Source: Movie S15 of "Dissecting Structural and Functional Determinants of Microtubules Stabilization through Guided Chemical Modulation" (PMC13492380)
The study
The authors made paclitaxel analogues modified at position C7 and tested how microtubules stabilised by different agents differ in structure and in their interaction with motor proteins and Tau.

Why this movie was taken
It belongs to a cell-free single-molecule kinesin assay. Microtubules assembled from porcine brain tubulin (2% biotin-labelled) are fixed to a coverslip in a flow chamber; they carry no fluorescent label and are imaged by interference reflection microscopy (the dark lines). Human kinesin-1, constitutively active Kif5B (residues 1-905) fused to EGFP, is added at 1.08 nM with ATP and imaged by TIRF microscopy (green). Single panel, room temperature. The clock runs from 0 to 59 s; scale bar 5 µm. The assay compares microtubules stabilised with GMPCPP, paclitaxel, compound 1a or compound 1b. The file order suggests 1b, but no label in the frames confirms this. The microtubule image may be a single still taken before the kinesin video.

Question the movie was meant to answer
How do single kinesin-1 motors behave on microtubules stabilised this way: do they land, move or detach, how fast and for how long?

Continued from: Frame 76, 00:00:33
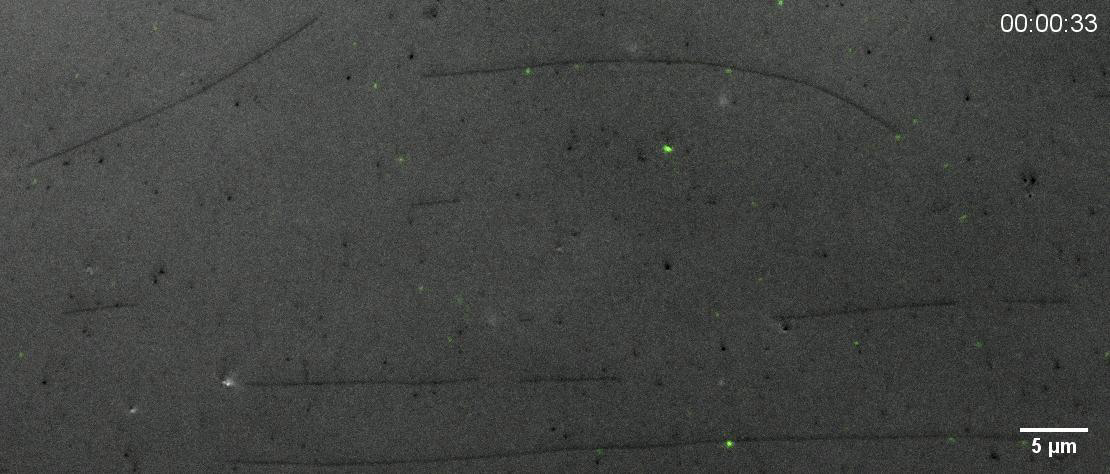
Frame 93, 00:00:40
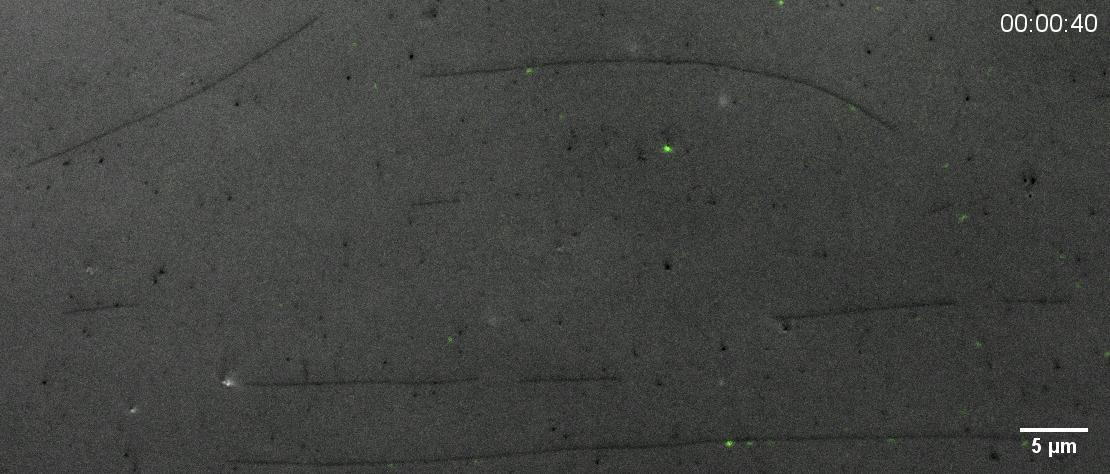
Kinesin-1 makes its longest run yet on the longest microtubule. The motor that landed near one end at about 28 s is still bound at 40 s, having walked about 6.6 µm in nearly 13 s, some 4.5 µm of it in this interval, at an average near 0.5 µm per second with no stop of more than about a second. It is moving toward the halted cluster but remains more than 10 µm away. Other faint motors lie on the approach side, about 1.5 and 3 µm from the cluster, so traffic may soon test whether it blocks the track. The cluster has now been stationary for over 10 s, long enough for a free walker to cover about 7 µm. It loses about a quarter of its signal around 35–37 s without moving, roughly one single motor's worth, by bleaching or loss of a dimer.

On the curved microtubule, the single runner advances about 1.3 µm further, then disappears by 36 s after about 3 µm in all. The faint flickering walker behind it can be picked out until about 37 s, some 4 µm from where it landed, if it is one motor. The tip signal vanishes at about 37 s, ending an apparently prolonged stay of some 17 s through release or bleaching. The mid-track static motor persists. A new motor at 40 s, about 4 µm short of the tip, shows that landing continues.

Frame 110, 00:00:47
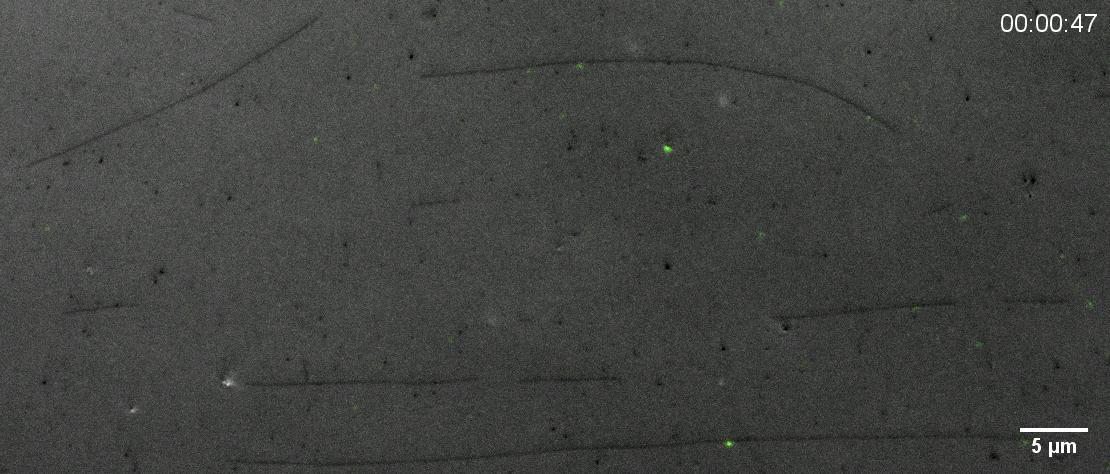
Kinesin-1 fails to test the cluster as a roadblock. The long-run walker on the longest microtubule disappears by 41 s, more than 10 µm short, and the two faint motors nearer the cluster vanish too. The cluster remains bound and halted, now for about 20 s, which points to a persistent catch on lattice or glass.

On the curved microtubule, the motor that landed at about 40 s walks roughly 1 µm toward the tip, then is lost by 42 s, still about 3 µm short. Another walks about 2.3 µm mid-track between 44 and 47 s at the usual speed. The long-lived static motor falls to a faint, flickering trace from 42 s, so its EGFP partly bleached or blinked, or it left and others touched the site briefly. The motor seen almost 4 µm ahead of its site at 47 s is probably a newcomer, since no signal bridges the gap.

A new motor walks about 0.9 µm on another medium-length microtubule between 46 and 47 s, near 0.7 µm per second, so the motors still step normally. Meanwhile, a glass-bound motor fades and recovers in place, so blinking still complicates apparent detachments.

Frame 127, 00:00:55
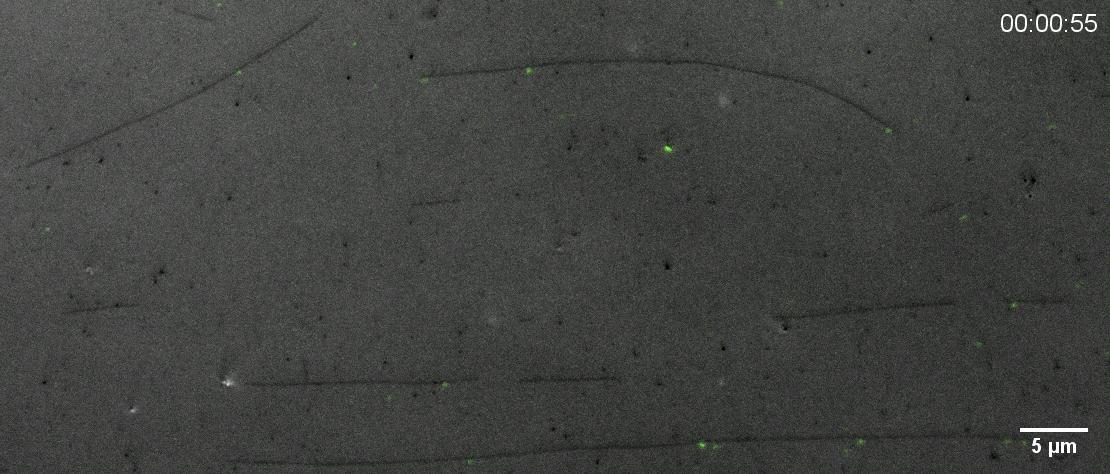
The halted kinesin-1 cluster starts walking again, so its arrest was reversible. It holds until about 50 s, then moves about 1.8 µm by 55 s in its original direction, again near 0.4 µm per second. Whatever held it for over 20 s let go without the cluster leaving its track; probably an inactive dimer, a glass contact or a lattice catch released while other dimers stayed bound. From about 54 s a weaker signal emerges just behind it and stays put as the cluster moves on to about 1 µm ahead, so it is either a new motor or one shed from the cluster.

Single motors still walk at about 0.6–0.7 µm per second. One lands on the track beside the bright particle at about 49 s and covers more than 4 µm by 55 s; another covers over 2.5 µm on the diagonal microtubule. On the curved one, two motors in turn approach the presumed plus end: the first reaches the tip after about 3 µm and is lost by 52 s, and the second is still there.

The former static motor's site is brightly occupied again from 48 s, suggesting recovery from blinking or rebinding at a favoured spot. At 54–55 s a walker moves about 1 µm up to this site and overlaps with the motor on it.

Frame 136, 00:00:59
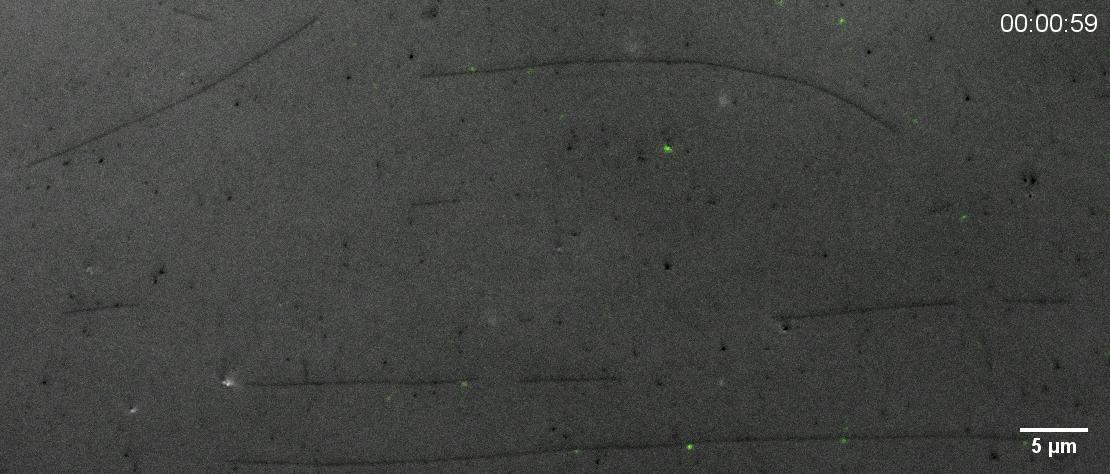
The resumed kinesin-1 cluster moves only in bursts. It covers another 0.9 µm by 58 s at about 0.4 µm per second, then halts again without detaching, as expected if some of its dimers intermittently catch while others keep hold. The weaker signal behind it did not follow and is gone by about 57 s.

At the curved microtubule's presumed plus end, the earlier walker is joined by a second, less than about 0.8 µm behind. The leader is lost at the tip first, the follower reaches the same place, and both are gone by 58 s. End release is likely, though bleaching could mimic it, so the earlier 17 s stay is not the rule here. At the static site, the combined signal drops back by 56 s and the arriving walker is not seen beyond it, so it probably detached or bleached there.

The motor walking away from the bright particle since 49 s completes about 6 µm, then slows to roughly 0.2 µm per second while still about 1 µm from the end; an end effect is only a guess. One motor on the longest track averages about 0.3 µm per second.

So on this lattice kinesin-1 lands, walks with consistent polarity and pauses. Without the other stabilisers for comparison, none of this can be assigned to the compound.

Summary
Kinesin-1 without cargo binds stabilised microtubules, walks on ATP and lets go again. Within the first second motors were already exchanging, and directed walking was clear by 2 s. Walkers sharing a track kept one direction throughout, as microtubule polarity requires; that direction is probably plus-end, known from other work. Most single walkers moved at 0.6–0.7 µm/s, as on three tracks at 8 s, with a few near 0.3. Most motors vanished mid-track, some after less than a micrometre; one covered about 6.6 µm between 28 and 40 s, another about 6 µm from 49 s to the end. Others reached track ends (19–22 s, 51–58 s). A signal at the curved microtubule's tip lasted about 17 s, if it was one motor, and some motors never moved along their track. One walker met such a motor at about 17 s, paused for a second and passed it. A bright particle, about four single motors' worth of signal, landed at 23 s, walked at 0.3–0.4 µm/s, stopped at about 27 s, restarted after 50 s and stopped again near 58 s. Visible motors fell about threefold over the minute, but landing continued to the end, so ATP and motors were not exhausted.

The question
The movie answers this partly. Kinesin-1 clearly lands and walks on this lattice, typically at 0.6–0.7 µm/s, with some slower, pausing or immobile motors. Tubulin-bound Kif5B in other work walked at about 0.87 µm/s, with median runs near 1 µm (PMC9365671). The sequences at 2–14, 18–26, 28–40 and 49–59 s show walking best. Visible runs ranged from about 0.3 to 6.6 µm and lasted from under a second to about 13 s. Detachment is less certain, because bleaching and blinking also end a signal. The number of visible spots took about 25 s to halve, and many glass-bound spots lasted tens of seconds, so bleaching probably did not end most short runs but may have cut some long ones. I followed selected motors, so mean run length and landing rate remain unmeasured. In a companion movie that is probably the paclitaxel one, judging by file order, walkers covered an overlapping 0.5–0.9 µm/s, some runs were also long and visible spots also declined. One field each cannot show a compound effect.

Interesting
1. The cluster stayed halted for over 20 s, then resumed in its original direction. Linked dimers may have held it on while one was caught by the lattice or glass. In other work, multi-kinesin cargos tended to pause at microtubule defects, while single motors dissociated there (PMC5347089). Its restart is clear; the mechanism is a guess. Counting EGFP bleaching steps and using defined motor assemblies would test it.

2. Stationary motors sat in the path of walkers. One walker paused at such a motor and passed it (about 16–18 s); another reached the curved microtubule's static site at 55 s and was not seen beyond it. That site dimmed to a flicker from 42 s and was bright again from 48 s. It may be a lattice defect, a sticky glass patch or a blinking motor. Confidence is low, with two encounters. Differently coloured kinesins would show whether walkers are delayed or lost there; tubulin incorporation could reveal damage.

3. Motors near track ends behaved differently: one static motor began to creep, reached the tip and a signal stayed there, others left within a second or two, and at 59 s one slowed about 1 µm from an end. End structure might vary between microtubules. Confidence is low, with few events. Polarity-marked microtubules, kymographs of many ends and cryo-electron tomography of end structure would test this.

